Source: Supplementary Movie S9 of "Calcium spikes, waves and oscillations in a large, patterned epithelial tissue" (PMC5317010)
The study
The authues image calcium in wing imaginal discs, an epithelial organ dissected from third-instar Drosophila larvae and kept in culture, and test which parts of the calcium machinery matter for the signals they see.

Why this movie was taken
It tests the role of calcium stored in the ER. One disc expressing the calcium sensor GCaMP5G in all cells (grey values, brighter when cytosolic calcium is higher) is filmed by LED widefield fluorescence with a 20x objective at 23 °C. According to the text, the medium is changed in sequence: Schneider's medium with 5% fly extract (FEX); Thapsigargin in FEX medium (20 µM; irreversibly blocks the SERCA pumps that refill the ER); BAPTA added in FEX medium (10 mM; binds extracellular calcium); then FEX medium again. A printed label names the medium. The printed clock (mm:ss) runs from 00:00 to 138:40; imaging was paused at medium changes. Single panel; no scale bar is visible in the first and last frames.

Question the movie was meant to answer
How does GCaMP signal in the disc, in level, place and timing, compare between the successive media?

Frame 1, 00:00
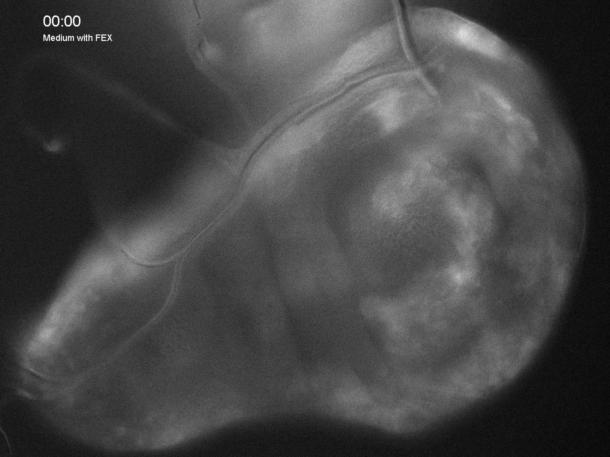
The wing disc is a folded epithelial sac that will form the adult wing and part of the thorax. Its rounded end holds the pouch, the future wing blade, ringed by hinge folds, and the tapering end is the notum. The edge farthest from the notum is the ventral rim, and the folds between pouch and notum are the dorsal hinge. An air-filled tracheal branch runs along one flank, and a neighbouring tissue, probably another disc, lies against it. Each cell keeps cytosolic calcium low by pumping it into the ER through SERCA or out across the plasma membrane. In other work on discs, calcium waves need the IP3 receptor, SERCA and the gap-junction protein Inx2 (PMC4980486), and more fly extract turns local spikes into waves (PMC8601605). In fly neurons, emptying the ER also opens store-operated channels that admit external calcium (PMC5087660). Thapsigargin will test the need for ER refilling, and BAPTA the contribution of external calcium.

In FEX medium the disc is already uneven: GCaMP is brighter in an irregular arc of patches in the pouch, in spots near the outer rim and along one notum margin, while the rest of the notum and much of the hinge are dim. Neighbouring regions therefore probably hold different calcium levels, as expected if groups of cells are at different phases of activity. One frame cannot show whether these patches travel, and in widefield, folds and thicker tissue also add brightness, so this is the baseline for later comparison.

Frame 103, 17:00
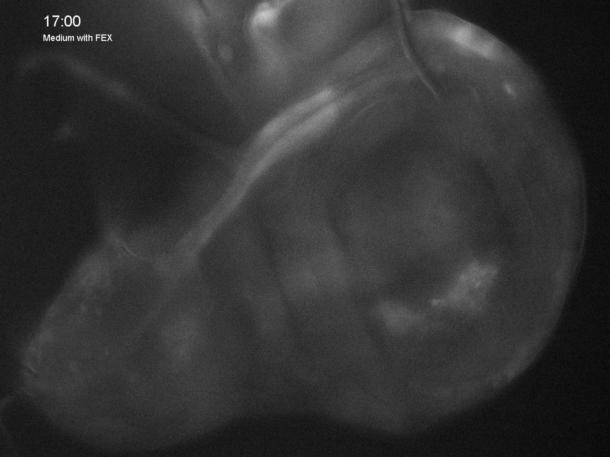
Calcium waves are sweeping through the pouch from its outer side toward the dorsal hinge, again and again. The first bright arc contracts inward and is last seen on the dorsal hinge side at 02:40, leaving the pouch quiet by about 04:00. A second wave starts at the ventral rim opposite the trachea near 06:20, enters the outer pouch by 08:40, forms a broad band by 11:20, lights the centre at 12:40 and ends on the dorsal hinge side at 14:00. It takes about five minutes to cross the pouch itself. A third starts at the same rim at 14:00, moves into the pouch by 15:20, and survives at 17:00 only as a smaller patch opposite the trachea.

Pouch cells stay high for only about two minutes as the front passes. Each cell probably releases ER calcium, passes the signal on through gap junctions, then pumps calcium back through SERCA before it can fire again. The recurring start at one rim suggests a favoured initiation site, perhaps cells more sensitive to FEX. The spot at the outer rim near the trachea stays bright and only fades slowly, so it has not yet shown a cycle. The notum margin dims late while a strip beside the trachea brightens.

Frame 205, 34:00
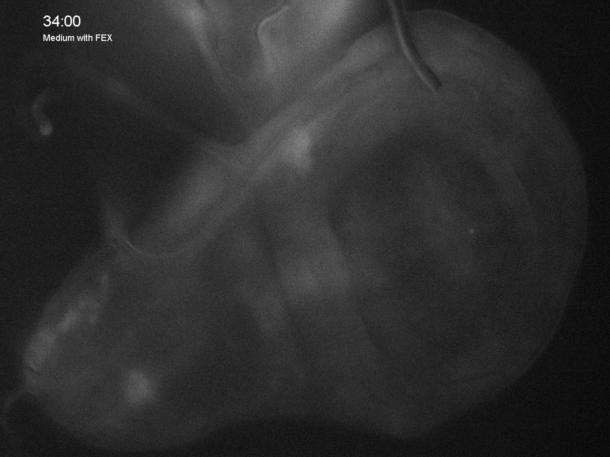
Calcium activity in FEX keeps recurring and now includes the hinge and notum as well as the pouch. The pouch patch has gone by 20:00, when cells along the ventral rim and adjoining folds are active. The next pouch wave comes from two places. A spot on the tracheal side at 24:00 grows into a large patch by 25:20 and spreads inward, a second front enters from the ventral rim opposite the trachea at 25:00, and the two merge at 26:20. The joined zone then moves across the pouch, leaving a small patch opposite the trachea at 28:20, and the pouch is quiet by 31:20. The starting side is therefore not fixed. Merging without a second pass fits cells that are refractory just after firing.

Activity also runs along the tracheal-side notum margin between 20:00 and 23:00, and returns at 28:20 and 34:00. The rim near the trachea falls quiet at about 25:20, fires again from 29:20, peaks near 30:20 and is dim by 34:00, so its cells cycle too, more slowly. A patch also passes along the dorsal hinge between 30:20 and 31:20. The quiet pouch at 34:00 is therefore probably a pause, with cells still able to clear calcium and refill their ER through working SERCA.

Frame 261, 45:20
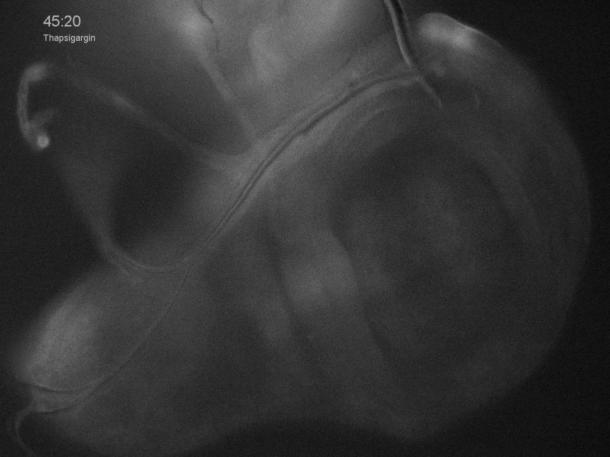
In the last minutes of FEX alone, another calcium wave sweeps inward across the pouch, repeating the route of the second wave. First a signal runs along the strip beside the trachea (34:40 to 37:20). Cells at the ventral rim fire at 35:20, a broad ventral crescent is active by 37:20, the active zone has moved inward as a ragged arc by 38:40, the pouch centre is bright at 40:00, and a last patch remains on the dorsal hinge side at 41:20. The passage takes about six minutes from rim to hinge side. Parts of the hinge and the notum margin fire with the centre. Outer pouch cells are dim again while central cells fire, and central cells stay above half of their rise for only about 80 seconds, so each cell clears its calcium fast, probably in part through SERCA. By 42:40 the whole disc is quiet.

At 45:20, now in thapsigargin, the pouch is dim, while the rim near the trachea and the notum tip are bright. With SERCA blocked, calcium leaking from the ER could raise cytosolic levels there, but both regions also fired in FEX, and focus shifted at the medium change. Pouch quiet this early cannot yet be told from another pause.

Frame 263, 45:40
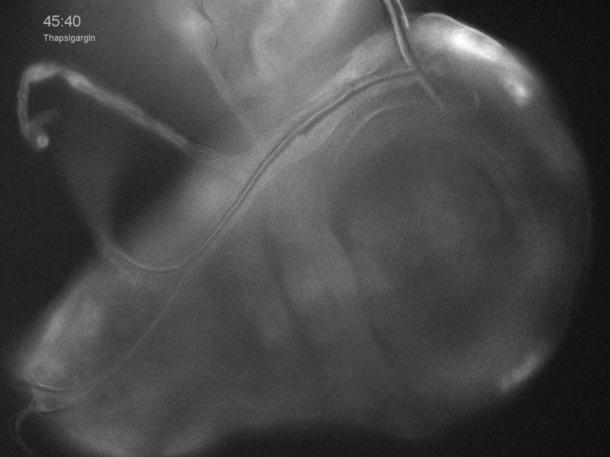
Cytosolic calcium appears to be rising across much of the tissue within 20 seconds on the clock, fastest at the disc's edges. The active rim near the trachea brightens strongly and extends along the edge to a second hot spot, a new patch lights on the opposite side of the ventral rim, and the thin strand looping out from the disc brightens along much of its length. The pouch, hinge, notum and neighbouring tissue rise more modestly and diffusely, with no front crossing the pouch.

This near-simultaneous rise differs from the inward waves in FEX and fits SERCA block: calcium leaking from the ER is no longer pumped back, and emptying stores may also open store-operated channels. Exposed cells perhaps respond first because the drug reaches them sooner. However, tissue outlines are sharper, so refocusing could contribute to the diffuse gain, though it explains the localised new rim patches less well. Whether the rise persists will help separate store leak from ordinary firing.

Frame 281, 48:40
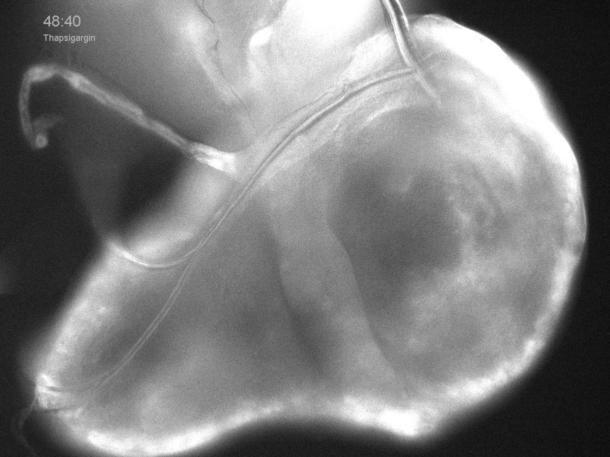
Cytosolic calcium has climbed across the disc and stays high, as expected when SERCA can no longer return leaked calcium to the ER. The separate hot spots join into a bright rim around most of the pouch and notum by 46:40. The rim does not fall back over the next two minutes, whereas ventral rim cells in FEX dimmed within two or three minutes of firing. The neighbouring tissue brightens too, so the response is not confined to this disc. This scale and persistence make refocusing a minor factor, although glow from the saturated rim inflates the interior signal.

The pouch cells have risen diffusely but their main response comes late: a ragged front enters from the ventral side opposite the trachea between 47:00 and 47:40, and by 48:40 the outer pouch is high while the centre and dorsal hinge side stay low. Drug may reach deeper cells later, or gap junctions may carry a signal that triggers stores not yet drained. Calcium entry through store-operated channels probably helps sustain the rise; BAPTA will test that.

The disc also starts to draw in at both ends, at the notum tip and the ventral rim, while the hinge stays put. Calcium may be driving actomyosin contraction.

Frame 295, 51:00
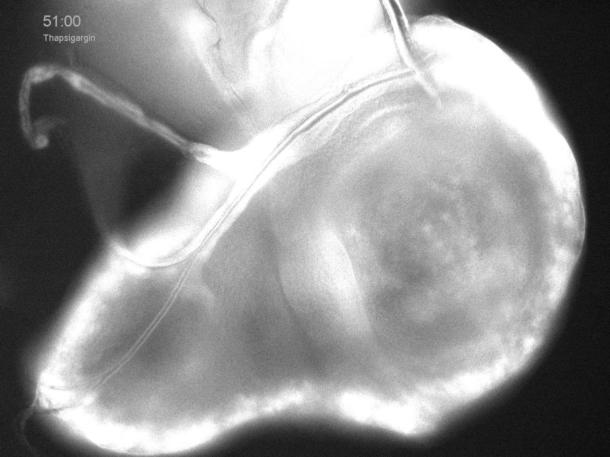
The pouch cells carry a last inward-moving calcium signal on top of the tissue-wide rise, so they evidently still have calcium to release or admit several minutes into thapsigargin. Ragged bright groups of cells advance from the outer pouch and from the tracheal side, nearly enclosing the dark centre by 49:00, and the centre peaks at about 49:40. The dorsal hinge fold beside the pouch climbs steadily from about 48:40 and is the brightest part of the interior by 51:00, when a small notum patch near the trachea also lights. This order fits gap-junction spread from pouch to hinge, but later drug arrival in folded tissue could give the same sequence.

The pouch centre falls back by about 15% between 49:40 and 51:00 while its surroundings still brighten, without returning to its dark state. Its cells may partly export calcium through plasma-membrane pumps. Much of the notum margin, the strip along the trachea and the neighbouring tissue keep brightening, which fits continued leak plus store-operated entry with no ER reuptake.

The disc goes on shortening, by about 2% since 45:40, with the notum tip and ventral rim both moving inward. Such a shape change did not accompany the brief waves in FEX, so it may need sustained high calcium.

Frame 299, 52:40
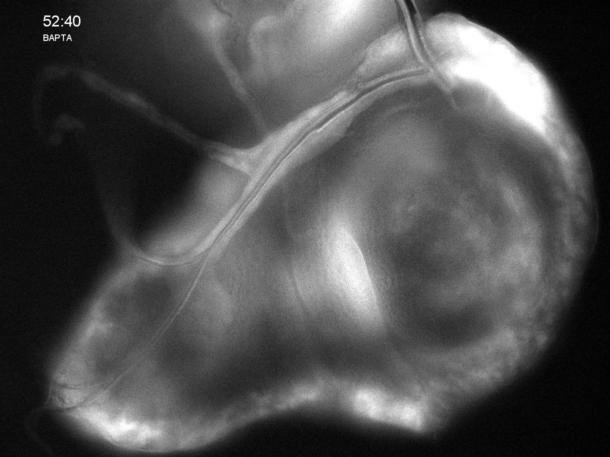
Cytosolic calcium is now falling across most of the disc as BAPTA takes away external calcium, so the high level in thapsigargin evidently depended on continuing entry. The tissue is already somewhat dimmer at 52:20, and by 52:40 the ventral rim, notum margins, strip along the trachea, outer strand and neighbouring tissue drop steeply. This supports the earlier guess of store-operated entry: with SERCA blocked, cells can probably still lower calcium by exporting it through plasma-membrane pumps once influx stops.

The empty background darkens too, but the fall is large and uneven, so a change in display scaling alone would not explain it, though the tissue shifts and the strand blurs. Exposed edge cells probably meet BAPTA first. The dorsal hinge fold beside the pouch stays high, perhaps because BAPTA reaches it late or its stores are still emptying. The rim near the trachea remains saturated over a smaller area. Pouch patches look clearer mainly because the surrounding glow has dropped; no new wave appears.

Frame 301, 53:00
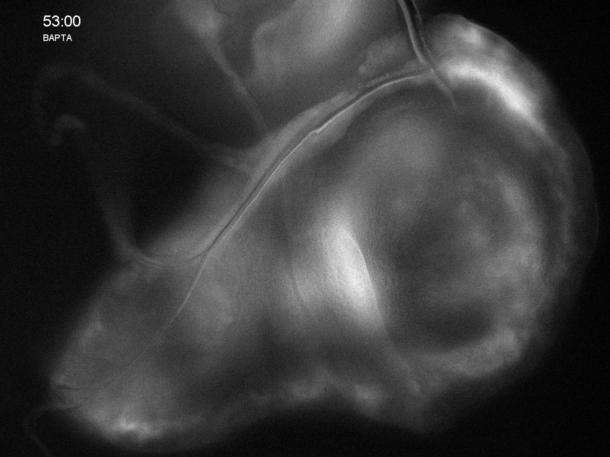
The exposed outer cells continue to lose cytosolic calcium in BAPTA, and the fall now includes the rim near the trachea, the last saturated region. Its outermost tissue dims first, leaving a bright band along the inner side. The ventral rim, notum margins, strip along the trachea, outer strand and neighbouring tissue also drop further within these 20 seconds. Even this strongly loaded rim therefore seems to have needed continuing external calcium to stay high. BAPTA itself should stay outside intact cells, so they are probably exporting calcium through plasma-membrane pumps and exchangers; if the drug has made membranes leaky, calcium could also escape passively.

The outside-in order fits BAPTA reaching exposed cells before buried ones. The hinge fold hardly changes and the pouch patches fade only modestly, with no new front. These folded or enclosed cells may still have external calcium around them or be draining residual ER stores; their later decline, if it comes, should show whether access delays them.

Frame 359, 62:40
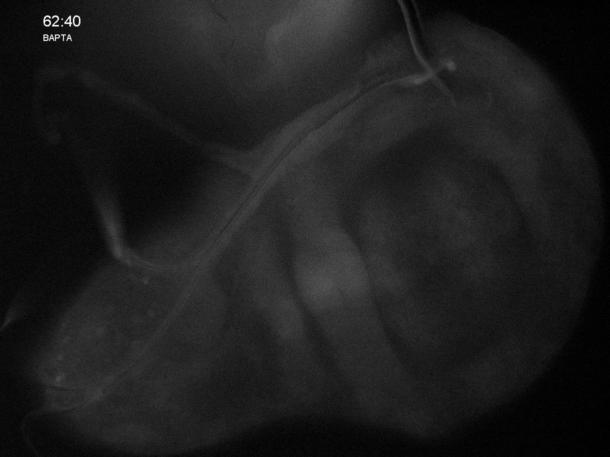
The hinge fold and pouch cells have now lost their high cytosolic calcium too, and the whole disc settles into a quiet, low state. Nearly all of this fall is over by 54:40, within 100 seconds. The fold's late but steep decline supports delayed BAPTA access, although final draining of its ER stores could look similar. One notum patch briefly brightens again at about 54:20, perhaps a last local release, then fades over the next few minutes with the neighbouring tissue.

From about 57:40 to 62:40 the level hardly changes, and no wave or local firing appears, in contrast to the repeated episodes in FEX. Above the background, the pouch and notum sit close to their level in a quiet pause between FEX waves, so the cells have returned to about rest. They probably have depleted ER stores, no SERCA to refill them and little external calcium to enter, so this silence cannot be assigned to either drug alone.

The disc also lengthens slightly again as the notum tip and ventral rim move outward, undoing part of the shortening in thapsigargin. That reversal as calcium falls fits relaxation of a calcium-driven contraction. Only the return to FEX can show whether the cells still respond.

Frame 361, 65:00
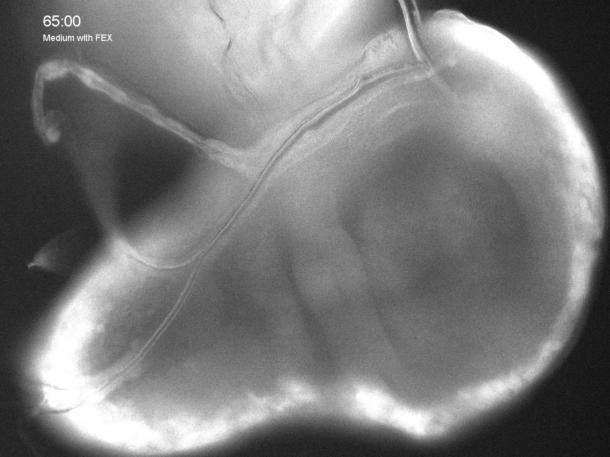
Restoring FEX medium, which lacks BAPTA, lets calcium flood back into the disc's exposed cells, so the silence at 62:40 was not due to loss of GCaMP or of its ability to respond. The ventral rim and notum margins go from dim to very bright, in places saturated, by 65:00, except for a weaker gap where the hinge reaches the edge. The outer strand and neighbouring tissue also brighten. Thapsigargin's block is irreversible, so store refilling probably cannot explain this. More likely, empty ER stores have kept store-operated channels open, and calcium enters as soon as it is available; leaky membranes would look similar.

The pouch, hinge and inner notum rise only diffusely, with no front or local firing, and the hinge fold no longer stands out. Medium exchange probably reaches the edges first, as BAPTA did. Glow, refocusing and perhaps brighter display inflate the interior gain, since the empty background brightens too. The rise falls within the medium change, so its course is unseen.

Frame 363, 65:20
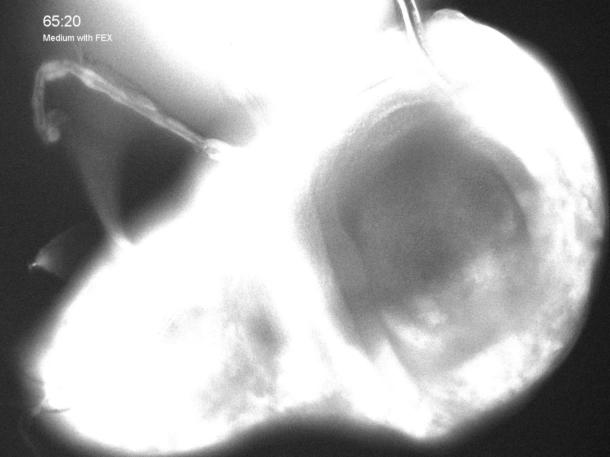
Calcium now pours into the interior of the disc. Within 20 seconds on the clock, nearly the whole notum, the hinge tissue next to it and the neighbouring tissue go from a diffuse, modest level to saturation, leaving only a small weaker area in the inner notum. The outer strand and empty background change little, so this is not a display change, although glow exaggerates its extent. The dim interior at 65:00 was therefore a lag.

With SERCA irreversibly blocked and stores probably empty, this looks like the calcium add-back response seen in fly neurons, where restoring calcium after thapsigargin gives store-operated entry (PMC5087660). Leaky membranes remain possible.

The pouch lags. Its rim band widens inward and ragged groups of cells light up on the side opposite the trachea, while the centre stays dim. The dorsal hinge fold bordering the pouch also stays dim, although hinge tissue just outside it is saturated. The fold and the pouch centre were late in thapsigargin too, and the side opposite the trachea was again first in the pouch, so the order partly repeats. Enclosed cells may meet calcium later, or gap junctions may pass it inward.

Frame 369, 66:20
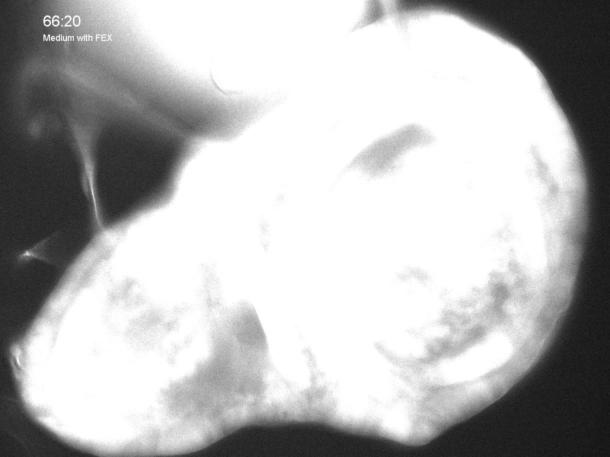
The pouch cells and the hinge fold beside them have now joined the calcium flood, so the lag at 65:20 was brief. Within 20 seconds on the clock the dim pouch centre saturates, far faster than the four to five minutes a wave took to cross the pouch in FEX. Such a rise fits influx outrunning export almost everywhere at once, with stores probably empty and SERCA blocked. A fast gap-junction spread could have been missed between frames, and leaky membranes remain possible. The centre even passes the outer pouch opposite the trachea, where the first groups lit, which weakens a simple outside-in spread.

The interior stays saturated to 66:20, so calcium there could still be rising or easing unseen. One small pouch area toward the trachea stays weaker, perhaps thinner tissue or cells taking up less calcium. The ventral rim is mottled from the start of the flood, so neighbouring exposed cells hold different levels, and it eases only by a few percent between 65:40 and 66:00. Clearer dimming of rim and notum at 66:20 coincides with a shift and refocus, so it is not yet secure recovery.

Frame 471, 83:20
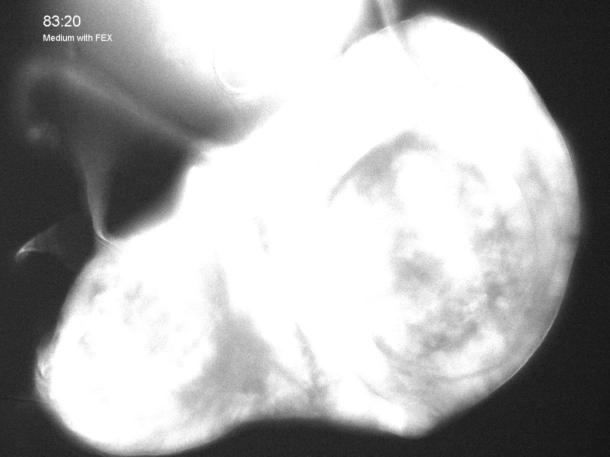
The disc's cells now hold a sustained calcium overload: after 17 minutes back in FEX, most of the hinge, notum, tracheal side and neighbouring tissue are still saturated, and no travelling wave is visible. With SERCA blocked, empty stores probably keep entry channels open, so influx and plasma-membrane export settle at a high balance, though leaky membranes would also hold calcium high. Saturation could hide small oscillations.

The pouch centre stays saturated, but patches between it and the side opposite the trachea ease a little by 83:20, while the weaker strip on the tracheal side refills. These opposite trends argue against a general recovery. The notum dims to 68:00–69:00 and refills by about 72:00, a single slow dip with no front.

The whole disc contracts again, by about 4% in length by 75:00 and only slightly more afterwards. The notum tip draws inward most, the ventral rim follows, and the hinge stays put. The disc shortened in thapsigargin, lengthened in BAPTA and now shortens further, so its length follows calcium. Calcium-driven actomyosin contraction is therefore likely, although osmotic change or tilting of the tissue could contribute.

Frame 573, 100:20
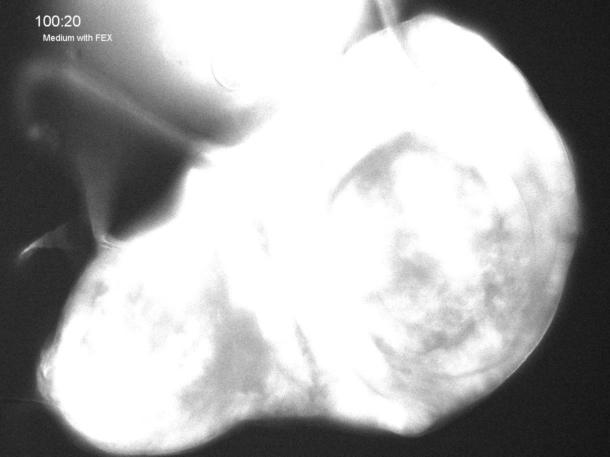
The disc's cells stay in the same calcium overload for another 17 minutes, with no wave, local firing or clear recovery. The hinge, much of the notum, the tracheal side and the neighbouring tissue remain saturated, and the pouch and inner notum keep nearly the same pattern of weaker areas.

Those weaker areas are informative because they lie below saturation and could still show a rise or fall. None shows an episode like those in FEX, even when followed at 20-second steps. The uneven level is therefore a lasting difference between regions, perhaps in tissue thickness, entry or export, rather than a slow recovery spreading outward.

Influx and plasma-membrane export are probably balanced at a high level while SERCA stays blocked and stores cannot refill. FEX and external calcium are both present, so neither is enough to restore cycling. Progressive cell damage remains possible, but the disc keeps its outline and its shortening has almost stopped.

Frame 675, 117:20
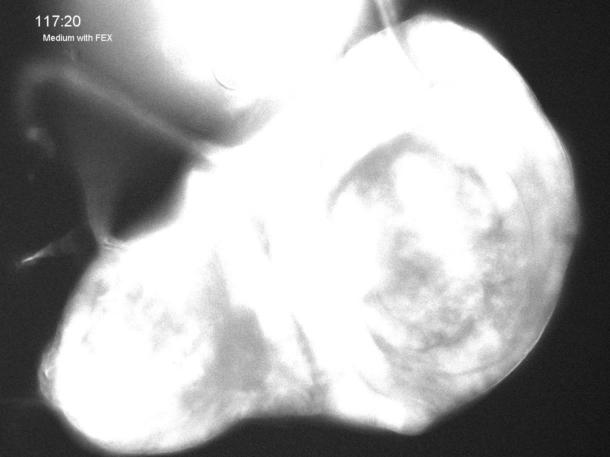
The disc's cells remain in calcium overload, but the balance now seems to tip very slowly downward. Between 100:20 and 117:20 the weaker areas of the pouch and notum deepen or widen slightly, the gaps along the hinge folds become a little clearer, and the outer strand fades. The change is gradual, with no front and no region firing and recovering. Most of the hinge, the tracheal side and the neighbouring tissue stay saturated, so any decline there would be hidden.

Export may be gaining slightly on entry, for example if store-operated channels slowly inactivate. Bleaching of GCaMP or its loss from damaged cells would look much the same, and a slight refocus could sharpen the gaps. The drift is tiny beside the 100-second fall in BAPTA, which suggests that substantial calcium entry continues. More than 50 minutes after FEX returned, cycling has still not visibly resumed, consistent with lasting SERCA block.

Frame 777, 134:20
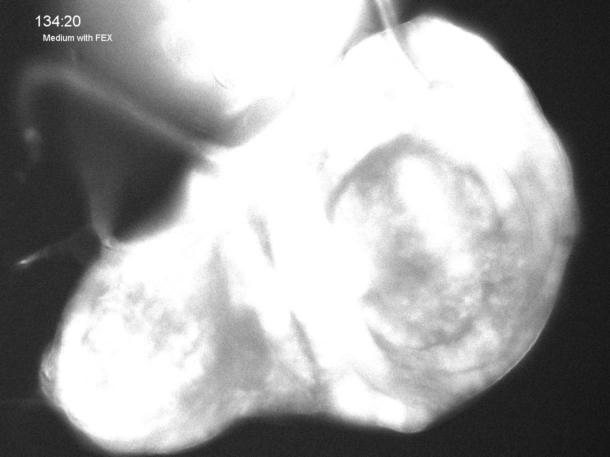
The disc's cells stay overloaded with calcium while the slow downward drift continues, still with no wave, front or region seen to fire and recover. The pouch and notum keep the same pattern of stronger and weaker areas, but the weaker areas widen a little. The hinge folds become clearer, and small gaps open in previously saturated hinge tissue. The neighbouring tissue's saturated area also shrinks, so the decline now shows in regions where saturation had hidden it.

Such a gradual loss across both tissues fits a slow shift in the entry–export balance, for example as store-operated channels partly inactivate. Bleaching or gradual leakage of GCaMP would also dim everything while keeping the pattern, and these frames cannot separate them. The disc's outline holds, which argues against gross collapse but not against cell damage. Nearly 70 minutes after FEX returned, cycling has not visibly resumed, as expected if cells without SERCA cannot refill their ER.

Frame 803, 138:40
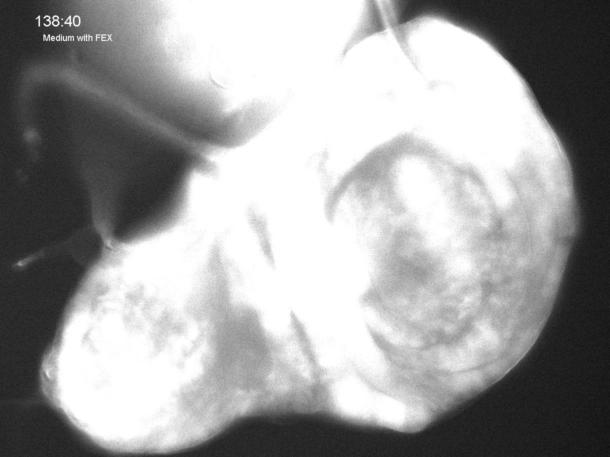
The disc's cells did not visibly change their calcium state in these last four minutes. The weaker pouch areas lie below saturation and keep the same pattern throughout. A wave like those in the first FEX period, which took several minutes to cross, should have shown there. The slow downward drift is very small over this time, and slight shifts in sharpness could explain the remaining differences.

Across the movie, FEX first gave recurring regional episodes and repeated waves across the pouch, each cell recovering within minutes. Thapsigargin gave a tissue-wide rise with a last inward signal, BAPTA a quiet low state, and renewed FEX a sustained overload without visible cycling. The disc shortened whenever calcium stayed high and partly lengthened when it fell. External calcium therefore supports a high level but not, with SERCA blocked, repeated firing, which probably needs ER stores that can refill; in other work, SERCA knockdown also abolishes disc waves (PMC4980486). Because this single disc met the treatments in sequence, calcium overload or cell damage could also have stopped the cycling.

